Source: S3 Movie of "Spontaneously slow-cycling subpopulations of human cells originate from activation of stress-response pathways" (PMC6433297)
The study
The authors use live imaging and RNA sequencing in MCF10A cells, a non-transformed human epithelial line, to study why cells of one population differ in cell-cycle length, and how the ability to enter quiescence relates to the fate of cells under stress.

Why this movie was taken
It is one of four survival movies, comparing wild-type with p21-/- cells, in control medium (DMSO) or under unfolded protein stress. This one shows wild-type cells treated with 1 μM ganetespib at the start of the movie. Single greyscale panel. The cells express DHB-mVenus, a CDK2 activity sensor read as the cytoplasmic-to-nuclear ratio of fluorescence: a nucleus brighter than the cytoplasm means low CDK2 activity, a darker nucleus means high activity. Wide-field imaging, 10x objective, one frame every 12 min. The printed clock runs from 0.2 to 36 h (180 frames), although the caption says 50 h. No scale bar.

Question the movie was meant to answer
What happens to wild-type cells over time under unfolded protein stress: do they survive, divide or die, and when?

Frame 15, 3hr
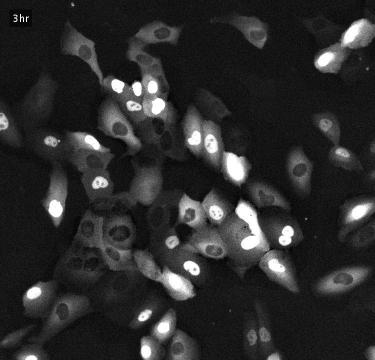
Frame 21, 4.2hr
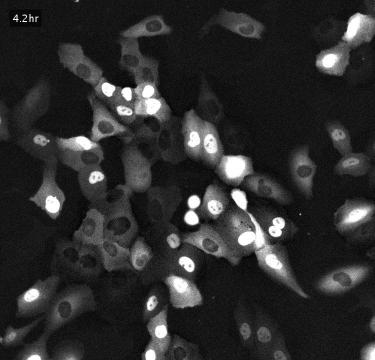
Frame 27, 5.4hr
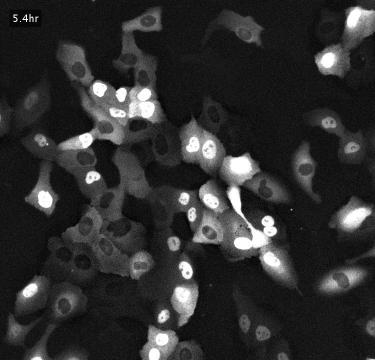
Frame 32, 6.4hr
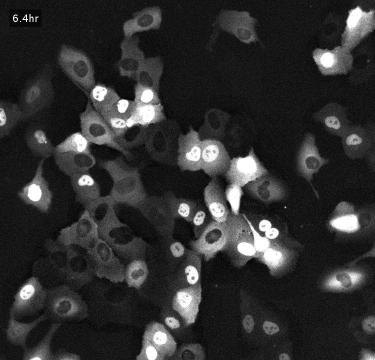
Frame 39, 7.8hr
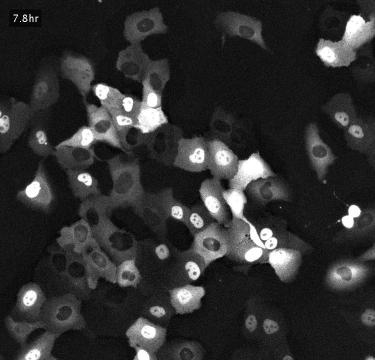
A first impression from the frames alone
Several cells make a reversible CDK2 excursion, low to intermediate or high and back to low, without dividing. Seen: the upper-cluster cell alternates repeatedly. The cell above the central group has a bright nucleus early, is nearly uniform from about 20 to 32 h, then regains a bright nucleus by 35-36 h. The cell below the paired nuclei has a bright nucleus at 3 h, a nearly even or patchy one from about 11 to 25 h, and a nuclear signal again by 36 h. The contact sheets show no division in these cells. Known: CDK2 entry can be reversed by stress before full commitment, and p21 can do it. Inference: HSP90 loss may leave cells repeatedly crossing the entry threshold, for instance as p21 and cyclin levels fall and recover. An excursion of 10 h or more is long for a simple aborted entry, so some may have replicated DNA in between. Changing cell thickness is the main alternative.

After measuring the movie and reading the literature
Stressed cells move CDK2 sensor out and back
In one movie of wild-type cells treated with an HSP90 blocker, 3 of 4 hand-picked cells moved a CDK2 sensor out of the nucleus, fully or partly, for hours and back again with no division seen, which suggests but does not prove that their cell-cycle engine was switched on and then off.

What is missing comes first: there is no mutant sensor, no p21 or APC/C signal, and no usable DMSO control for single cells. Cause and drug dependence are therefore untested.

In one movie of wild-type MCF10A cells under ganetespib, 3 of 4 chosen cells moved the CDK2 sensor out of the nucleus and back without a seen division; this is 2 of the first reader's 3, plus one found here. How common it is was not measured.

Cell A starts strongly nuclear (N/C about 2.5, clipped), falls to 1.07 at 16 h, recovers to 2.07 at 22.6 h, falls to 0.84 at 25 h with a visibly dark nucleus, and is above 2 by 30 h. Nucleoli and outline stay visible in both dips and it does not round up. Only its second dip is true exclusion. Cell R goes from 1.98 to 0.73 at 17 h and back to 1.93 at 36 h, with a partial return between. Cell B is only near-uniform (about 1.1) from 25 to 33 h and regains contrast by 36 h. Cell C dims in both compartments and is rejected.

Against this reading: the stable control D wanders from 1.7 to 3.4; A's ratio depends on the ring (1.19 or 1.07 at 16 h); A's summed signal changes between about 86,000 and 115,000. For it: nucleus and cytoplasm move oppositely in A and B (-0.55, -0.47) but together in D (+0.58), and shape alone hardly gives N/C below 1. The sensor movement is seen; a CDK2 change is inferred.

Replication during the excursion gets no support in A, whose nuclear area is unchanged (217 px), a weak proxy. In the p21-/- ganetespib movie roughly five cells, by eye, lose nuclear sensor with no return seen. This fits p21 but is confounded by early death, and CDK2 reversal without p21 is published. DMSO movies were too motile to compare.

The source paper reports CDK2 loss without mitosis under stress. In what I read it shows no low-high-low course; such cells would be classed as low at drug addition. Stress-induced return to quiescence and S-phase CDK2 fluctuation are known in these cells. What is left as new is the rise and return in cells that began low: a new case of a known kind, on three cells. Next: the authors' H2B tracks with raw intensities in all four conditions.

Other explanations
1. Thickness or shape (A, R 0.1; B 0.3; C 0.5). For: control D wanders 1.7-3.4; B changes shape as it goes uniform and stays at or above 1; C dims in both compartments. Against: opposed compartments in A and B, N/C below 1 in A and R.
2. Wrong-cell tracking (A 0.03, B 0.1, R 0.1). Overlays every 4 (A) or 6 (B) frames; nucleoli recognisable. R sampled coarsely beside a touching neighbour.
3. Mitotic slippage (A 0.03; B, R 0.1). For: multilobed nuclei elsewhere in the field. Against in A: intact nucleus in both dips.
4. Endoreplication (A 0.1; B and R open). Against in A: area 217 to 217 px, a weak proxy for DNA.
5. S-phase fluctuation of CDK2 by replication stress (0.15 for partial swings). For: known in MCF10A. Against: A and R return to fully nuclear sensor.
6. Nuclear transport fault, or loss of kinase or cyclin as HSP90 clients (0.2). Cells are asynchronous, which argues against a global transport fault; kinase loss is untested.
7. Ordinary behaviour also present without drug (0.3): not excluded, since DMSO cells could not be followed.

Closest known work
Nearest opened: PMC6433297 (source): same cells, sensor, drug; CDK2 drop without mitosis under stress. Left as new: cells that start low, rise and return, and one doing so twice.
PMC10338338 (opened, passages): MCF10A lose CDK2 activity and re-activate APC/C without mitosis after CDK4/6 inhibition or mitogen loss; a G0-like 4N state also in cells lacking p21, p27 and p16. Differs: imposed inhibitor, one-way in passages read. Counts against p21 as the only route.
PMC7213986 (opened, passages): stress, including tunicamycin, inactivates CDK4/6 and returns MCF10A to quiescence. Differs: other stressors.
PMC6436092 (opened, passages): CDK2 fluctuates in S phase of MCF10A through ATR, also after quiescence exit. Differs: modulation within S phase.
PMC12316910 (search opening only): G2 damage collapses G2 to tetraploid G1 by p21-mediated CDK2 inhibition.
PMC5418196 (search opening only): residual Cdk activity before permanent exit.
Searches; the last (p53 fluctuation and escape) found nothing relevant, which does not show absence.

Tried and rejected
Automatic bright-dark-bright linking: 289 bright and 473 dark tracks of 12 frames or more in the main movie, mostly false links; output was cut off before the other movies, so it says nothing about them. Automatic tracking of dark-nucleus controls E and G drifted. An 8 h rhythm in A (dips near 8, 16, 25 h) rejected: first dip clipped, second has a long shoulder, one cell. Thresholded areas that merged with cytoplasm were discarded (for example A f27, f67; B f25, f178-180), so B's nuclear area before and after is unknown. Constancy of A's summed signal, used in the first draft, withdrawn. Cell C rejected.

